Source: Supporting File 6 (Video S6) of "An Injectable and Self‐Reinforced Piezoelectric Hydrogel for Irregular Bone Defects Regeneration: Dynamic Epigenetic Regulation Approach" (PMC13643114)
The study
The authors make a hydrogel from silk fibroin, tyramine-modified carboxymethyl cellulose and MXene-cellulose nanofibre sheets, which produces a voltage when compressed, and test how bone marrow mesenchymal stem cells (BMSCs, apparently rat) respond to it.

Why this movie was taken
The file carries no descriptive caption; it is most likely one of the live Fluo-4 AM time series of BMSCs. Fluo-4 (green) is a dye that is brighter when intracellular calcium is higher. In the stimulated condition a ring-shaped hydrogel is compressed cyclically while cells in its central opening are not themselves compressed. Related conditions in the paper are untreated control, hydrogel without compression, and hydrogel with or without compression plus the calcium chelator BAPTA. Which condition this file shows is not stated, so stimulation and chelator are both uncertain. Single panel, 100 frames, 512 by 512 pixels; no clock or scale bar is visible in the two frames checked, and the frame interval is not given.

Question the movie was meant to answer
Does the calcium signal in these cells change over the recording, and if so, in which cells and when?

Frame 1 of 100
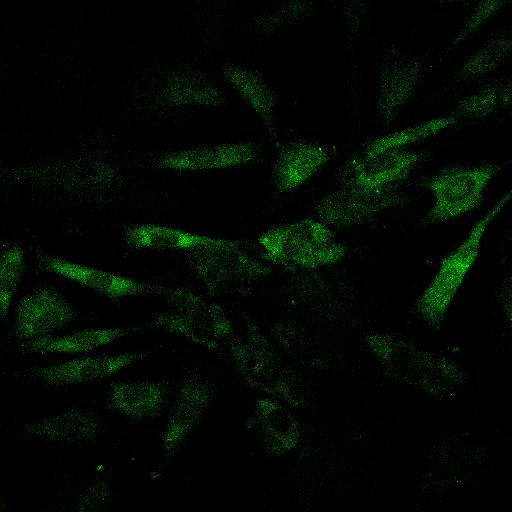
These bone marrow mesenchymal stem cells are adherent and well spread, some as thin spindles and others as broad polygons, the usual fibroblast-like forms of this cell type. In cells generally, pumps and exchangers hold resting cytosolic calcium near 100 nM, against millimolar calcium outside and a large store in the endoplasmic reticulum. Opening plasma-membrane channels or store IP3 receptors therefore raises it within seconds, and in other work mesenchymal stem cells also oscillate spontaneously. The study asks whether voltage from a compressed hydrogel can trigger such a rise, perhaps through voltage-gated channels, and feed into bone-forming differentiation; whether this dish is stimulated or BAPTA-treated is unknown.

At the start, the cells give a low to moderate Fluo-4 signal that differs from neighbour to neighbour: several spindles and a few polygonal cells are clearly brighter, while flat cells between them barely show. No cell stands out as being in a strong calcium surge. Several cells have a dimmer oval, probably the nucleus, within brighter cytoplasm, and some spindles are brightest in patches beside it, where the cell is thick or dye has perhaps entered organelles. Because Fluo-4 is not ratiometric, these differences may reflect dye loading and thickness as much as calcium, so each cell's own baseline is the reference.

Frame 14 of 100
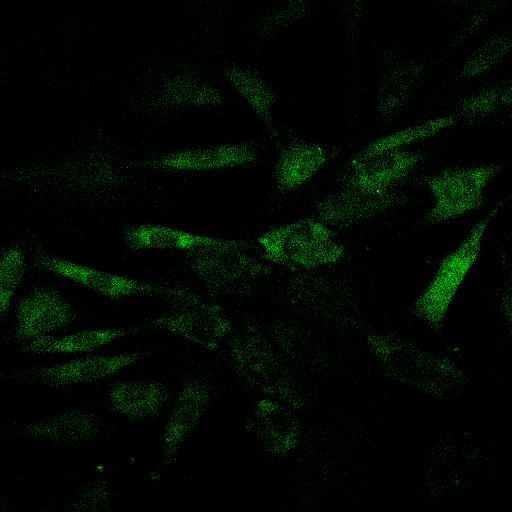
Calcium rises in a few cells at nearly the same time while most of the population stays near baseline. The long spindle already among the brightest brightens from frames 4 to 6. Its Fluo-4 signal peaks in the thin process (about 60% above start-level trend) and adjoining body at frame 6, but only at frames 7 to 13 at the far end of the body. Calcium therefore probably starts on the process side and spreads along the cell, as regenerative store release or diffusion would produce. The body is still brighter than at the start at frame 14, while the process has faded.

A paler cell beyond the neighbouring polygonal cell roughly doubles by frames 6 to 7 and has fallen below its starting level by frame 10, a brief transient cleared by pumps. The central polygonal cell also rises, by only about 13%, at frame 6, and a slim spindle beside the compact triangular cell brightens slightly at its outer end around frames 11 to 15.

The near-coincidence of three separated cells could be chance, a diffusible signal such as ATP, or a shared stimulus. Most neighbours, including the polygonal cell beside the bright spindle, do not join in, so calcium signalling is selective rather than field-wide.

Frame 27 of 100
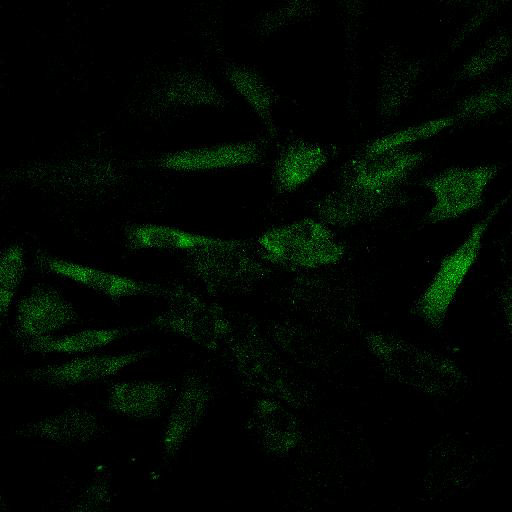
Most cells stay close to resting calcium, but two short events are confined to parts of single cells. The bright spindle's thin process flashes at frame 19, about 50% above its level on either side, and is nearly back within two frames, while the cell body keeps dimming. So brief and local a signal would fit a cluster of channels opening in the process, or calcium entering a thin volume, without enough release to carry it through the body.

The slim spindle next to the triangular cell then brightens at frames 25 to 26, mostly in the end facing that cell, where Fluo-4 rises by half or more while the opposite end barely changes. By frame 27 this end is already falling, and the triangular cell itself has not fired. A release site at one end with fast local pumping could keep the signal there.

The bright spindle's body recovers slowly from its first rise, helped by gradual fading that flat cells share and that is probably photobleaching. The central polygonal cell keeps the same contrast between its inner region and the rest, so nothing indicates calcium moving into its nucleus here.

Local events of this kind show working calcium channels and clearance, but do not identify the treatment.

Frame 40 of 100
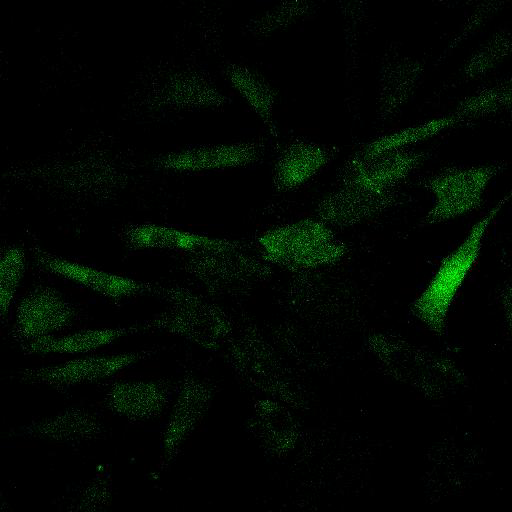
Neighbouring cells now fire one after another. The compact, roughly triangular cell above the central polygonal cell starts to rise around frames 28 to 29, reaches about twice its baseline at frame 31, is falling by 33 and is near baseline by 36 to 37. That quick rise and slower fall would fit a burst of store release or channel entry, then clearance by SERCA and plasma-membrane pumps.

The central polygonal cell makes a small step at frames 28 to 30, during the triangular cell's upstroke, and then its main rise, peaking at 36. Its probable nuclear region about doubles while the rest gains about a third, so a calcium rise reaching the nucleus explains this better than focus; Fluo-4 may also simply report more strongly there. The bright spindle flickers in its process at frame 29, then climbs from about 35, mostly in the end of the body away from the process, and is near its maximum at 40.

With the slim spindle's flash just before, the peaks run from cell to neighbour at roughly five-frame spacing. Paracrine ATP, which seems to start such oscillations in other mesenchymal stem cells (PMC5397732), could link them, but the spindle and central cell began stirring before the triangular cell had peaked, so independent firing remains possible. Most flat cells stay dim. Complete BAPTA buffering looks less likely; partial buffering, spontaneous activity and uneven responses to stimulation all remain possible.

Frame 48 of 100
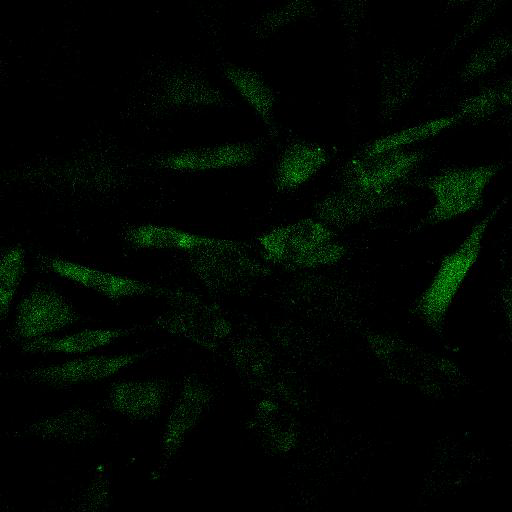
The two cells that had been active now bring their calcium back down, and no clear new transient starts. The bright spindle holds its peak through frame 41, then loses more than 40% of its Fluo-4 signal by frame 48. This fall is slower than the triangular cell's earlier spike and would fit SERCA and plasma-membrane extrusion working against some lingering release or entry. The polygonal cell beside it and most other neighbours stay nearly steady, so bleaching or a field-wide dimming cannot explain most of the drop.

The central polygonal cell finishes its recovery over the same frames. Its signal drops by about 30%, and by about 40% in its probable nuclear region, most of it by frame 43, after which darker patches are visible again. The nuclear region falling faster and further than the rest supports a real calcium rise that reached the nucleus around frames 36 to 40.

The spindle's second rise and recovery suggest that it can refill and fire repeatedly, perhaps through an IP3-receptor cycle of release and store refilling. The cycle is cell-specific and does not identify the treatment.

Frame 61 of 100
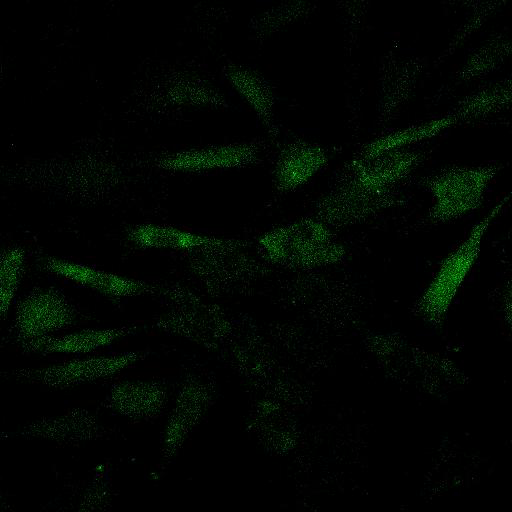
Activity moves to cells that had been quiet, as small rises rather than full spikes. In the cluster on the far side from the bright spindle, a broad rounded cell brightens by about a quarter at frames 51 to 55 and then settles back. The short spindle that points toward the triangular cell rises by a similar amount, peaking at frame 53. The slim spindle beside the triangular cell begins a series of small rises around frames 53 to 56 and again near 59 to 60, mainly in the half away from that cell. Each could come from modest store release followed by pumping, and repeated small releases in one half suggest a local, partly refilled store.

These three cells overlap in time without a front passing through the cells between them, so a shared cue is possible but coincidence is as likely.

The bright spindle has finished recovering and lies on a plateau from about frame 52. It remains the strongest Fluo-4 emitter, probably because of dye load and thickness. The triangular and central polygonal cells do not fire again, and the slow dimming they share with quiet cells is probably bleaching.

The spindle's two larger rises began roughly 25 to 30 frames apart. This still allows a slow oscillator, but two events cannot establish a rhythm.

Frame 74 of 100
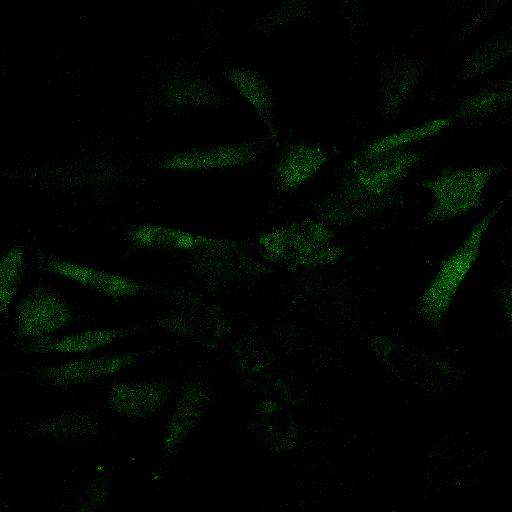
The slim spindle beside the triangular cell now gives its largest rise, so the population is not fully at rest. Its whole length brightens at frame 63, by about half over its resting level. The half facing the triangular cell peaks at once and is falling by 65 to 66, whereas the other half stays high until about frame 67; both are back to baseline by about 70. After its small local rises, this looks like release that finally spread through the cell, then was cleared sooner at one end, perhaps because pumps, thickness or store content differ along it. SERCA refilling between events could explain the build-up, though that is a guess.

The bright spindle keeps a nearly steady body signal, with no third whole-cell rise, so its earlier rises look more like irregular events than a fixed cycle. The triangular and central polygonal cells also stay quiet, fading slightly along with their neighbours as bleaching would produce.

The pale cell that fired near the start begins to brighten slightly at frames 72 to 74, the first change in it since then. Scattered, irregular firing that passes from one cell to another would fit chance store release, but uneven responses to stimulation could look the same. Without the compression timing, the frames cannot separate them.

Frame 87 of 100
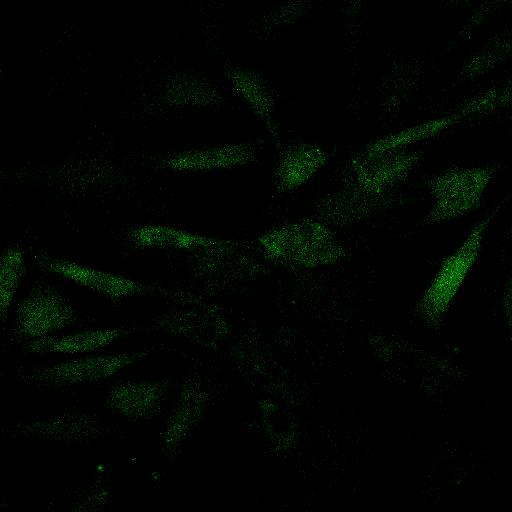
The two cells that rose together near the start do so again. The pale cell climbs from about frame 74, more than doubles its resting Fluo-4 signal by frame 79, and is back to baseline by about 83 to 84. The bright spindle's thin process brightens by about 40% at frames 76 to 78, the adjoining part of the body follows weakly near 79, and the far end of the body does not clearly respond. The process then fades. A calcium rise that starts in the process but fails to carry through the body would explain this; a focus change would not, since the polygonal cell beside it stays steady.

The pairing is striking because the cells are separated by others that stay quiet. A shared paracrine cue such as ATP, or contact outside the view, could link them, but two coincidences do not prove it. The pale cell's second rise is slower than its first, perhaps because fewer channels opened or its store was less full.

The triangular cell stays quiet. The central polygonal cell is flat until frame 86 and at 87 begins to brighten, most in its probable nuclear region, which could be the start of a new release.

These events show that the cells can still release and clear calcium late in the recording, despite the gradual bleaching of the dye.

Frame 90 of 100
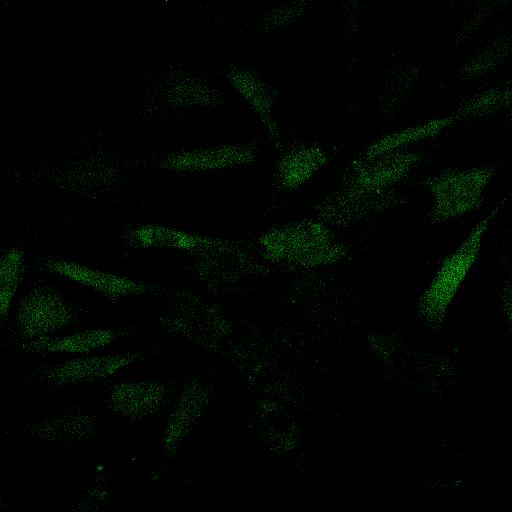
The central polygonal cell goes through another small calcium transient. Its Fluo-4 signal reaches its peak at frames 88 to 89, about a fifth above resting level across the whole cell and more than a third in its probable nuclear region, and is just starting to fall at frame 90. The cell looks evenly filled because the nuclear region gains most, the same pattern as its larger rise around frames 36 to 38. This repeat in the same place supports calcium reaching the nucleus, through pores or from the nuclear envelope, rather than dye redistributing; stronger Fluo-4 response in the nucleus could exaggerate it.

Quiet flat cells, the triangular cell and the bright spindle's body hold nearly steady, and the field does not move, so a general focus change is unlikely. No signal passes to a neighbour: unlike the earlier event, this one is neither preceded nor accompanied by a spike in the triangular cell, so the central cell can fire by itself.

Small, isolated release of this kind fits spontaneous activity, and the frames still give no evidence about stimulation or BAPTA.

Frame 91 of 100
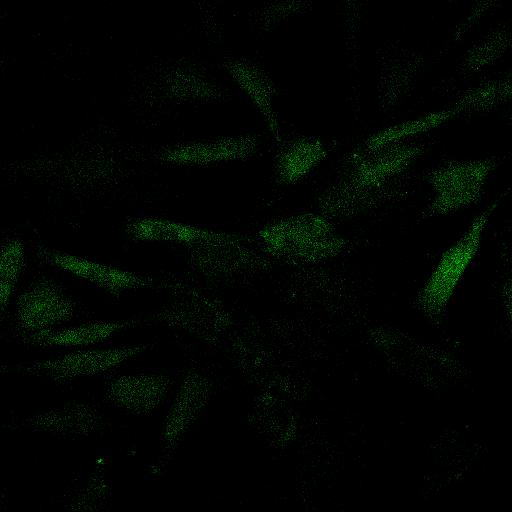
The cells all shift together within one frame, by only about one-twentieth of a long cell's length, keeping their spacing and shapes. Crawling or contracting cells would move separately, and the debris shifts equally, so the dish or stage moved rather than the cells.

The bright spindle's body keeps nearly the same Fluo-4 signal, and the triangular cell does not fire. The central polygonal cell dims slightly further from its peak at frames 88 to 89, as pumps clear its small transient. Its darker patches and a curved brighter rim near its upper edge are easier to see again; falling calcium would do this, although the jump could also have changed the focal plane slightly. Because its rise came before the movement, the movement did not cause it.

A bump or hydrogel compression could have caused the shift, but the frames cannot say which. In other work, mechanical disturbance can open channels such as Piezo1 in mesenchymal stem cells; no such response is visible yet, though a delayed one remains possible.

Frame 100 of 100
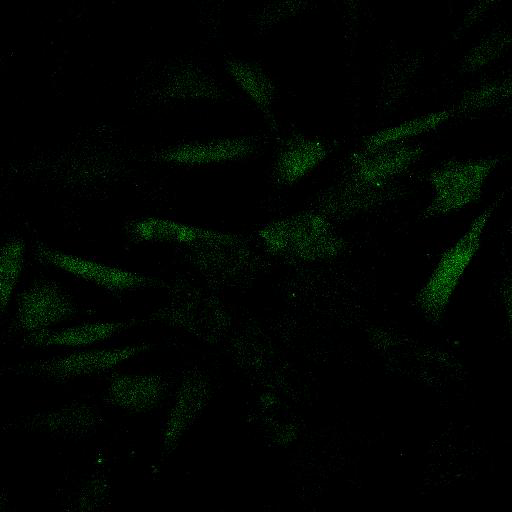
Most cells finish the recording at resting calcium, and the disturbance at frame 91 triggers no general response. Over the next nine frames neither the bright spindle nor the triangular cell fires, and most cells only continue their slow fading. The one possible exception is a small rounded cell in the cluster on the far side from the bright spindle, which brightens by roughly a tenth to a fifth between frames 92 and 98 and then falls; this is weak, and a changed focal plane could contribute. Channels such as Piezo1 usually raise calcium within seconds when opened, so either the movement barely strained these cells or any entry was too small for Fluo-4 to show; the unknown frame interval limits this. The cells keep their new positions, which fits a single dish or stage displacement better than repeated compression.

The central polygonal cell completes its recovery from the small transient at frames 88 to 89.

Across the movie, a minority of cells produced clear rises, scattered from frame 4 to frame 90 rather than limited to one period, and several fired more than once. Such sparse, mostly unsynchronised firing is probably spontaneous, but a weak or uneven response to stimulation cannot be excluded.

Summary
Bone marrow mesenchymal stem cells keep resting cytosolic calcium low by pumping it out or back into the endoplasmic reticulum. Brief channel opening or store release raises it, which Fluo-4 reports as brightening. Here most cells stay near baseline, but a minority fire from beginning to end. At frames 5 to 7 the bright spindle and a paler cell rise, with a small rise in the central polygonal cell. The spindle's process flashes at 19. The slim spindle's end rises at 25 to 26, the triangular cell doubles at 31, the central cell peaks at 36 and the bright spindle at 40 to 41. Later, a rounded cell and a short spindle rise slightly at 51 to 55, the slim spindle rises repeatedly and most strongly at 63 to 67, the pale cell and the spindle's process rise again at 76 to 79, and the central cell rises slightly at 88 to 89. A whole-field displacement at frame 91 draws no general response. Baselines fall throughout, to roughly half in many cells and a third in flat ones, probably through bleaching or dye loss.

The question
Yes, calcium changes, but in a minority of cells, at different times and over most of the recording. The largest rises, roughly a doubling, are in the pale cell (frames 5 to 7 and 79) and the triangular cell (31); the bright spindle rises by about 70% at 41, the slim spindle and central cell by about half. There is no population-wide or lasting rise, and baselines end dimmer than they began. Among the paper's other Fluo-4 recordings, one (labelled Video S3) shows many cells rising over its first third, while three show almost no transients and only fade. This dish lies between them, and is clearly more active than the quiet ones. The conditions are not stated, so compression cannot be named as the cause: spontaneous firing, seen in some but not all mesenchymal stem cells elsewhere (PMC4203723), or a weak or partly buffered response would fit. Complete BAPTA buffering seems unlikely; partial buffering remains possible.

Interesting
1. The bright spindle's signal often starts in its thin process. At frame 6 it spreads toward the body, at 19 and 77 it largely stays local, and at 40 to 41 the far end of the body rises most. The places and times are fairly clear; separate release sites with a threshold for spreading are a guess. Faster imaging along the cell, with IP3-receptor block or calcium-free medium, would test it.

2. Peaks run from the slim spindle (26) to the triangular cell (31), central cell (36) and bright spindle (41), and the pale cell and the spindle's process rise together twice. ATP or gap-junction signalling could link them. Confidence is low: the sequence happened once, some rises began before the previous cell peaked, and most flat cells stayed dim. Apyrase, P2-receptor blockers or a gap-junction blocker, compared with shuffled event times, would test it.

3. In the central polygonal cell the probable nuclear region gains most in both later rises: it about doubles at 36 and gains over a third at 89. Separately, a small rounded cell's dim nucleus fills in slowly over the whole movie without a spike. The first is probably calcium reaching the nucleus, helped by brighter nuclear dye; the second may be dye redistribution or focus drift. Z-stacks with a nucleus-targeted calcium sensor would separate these.

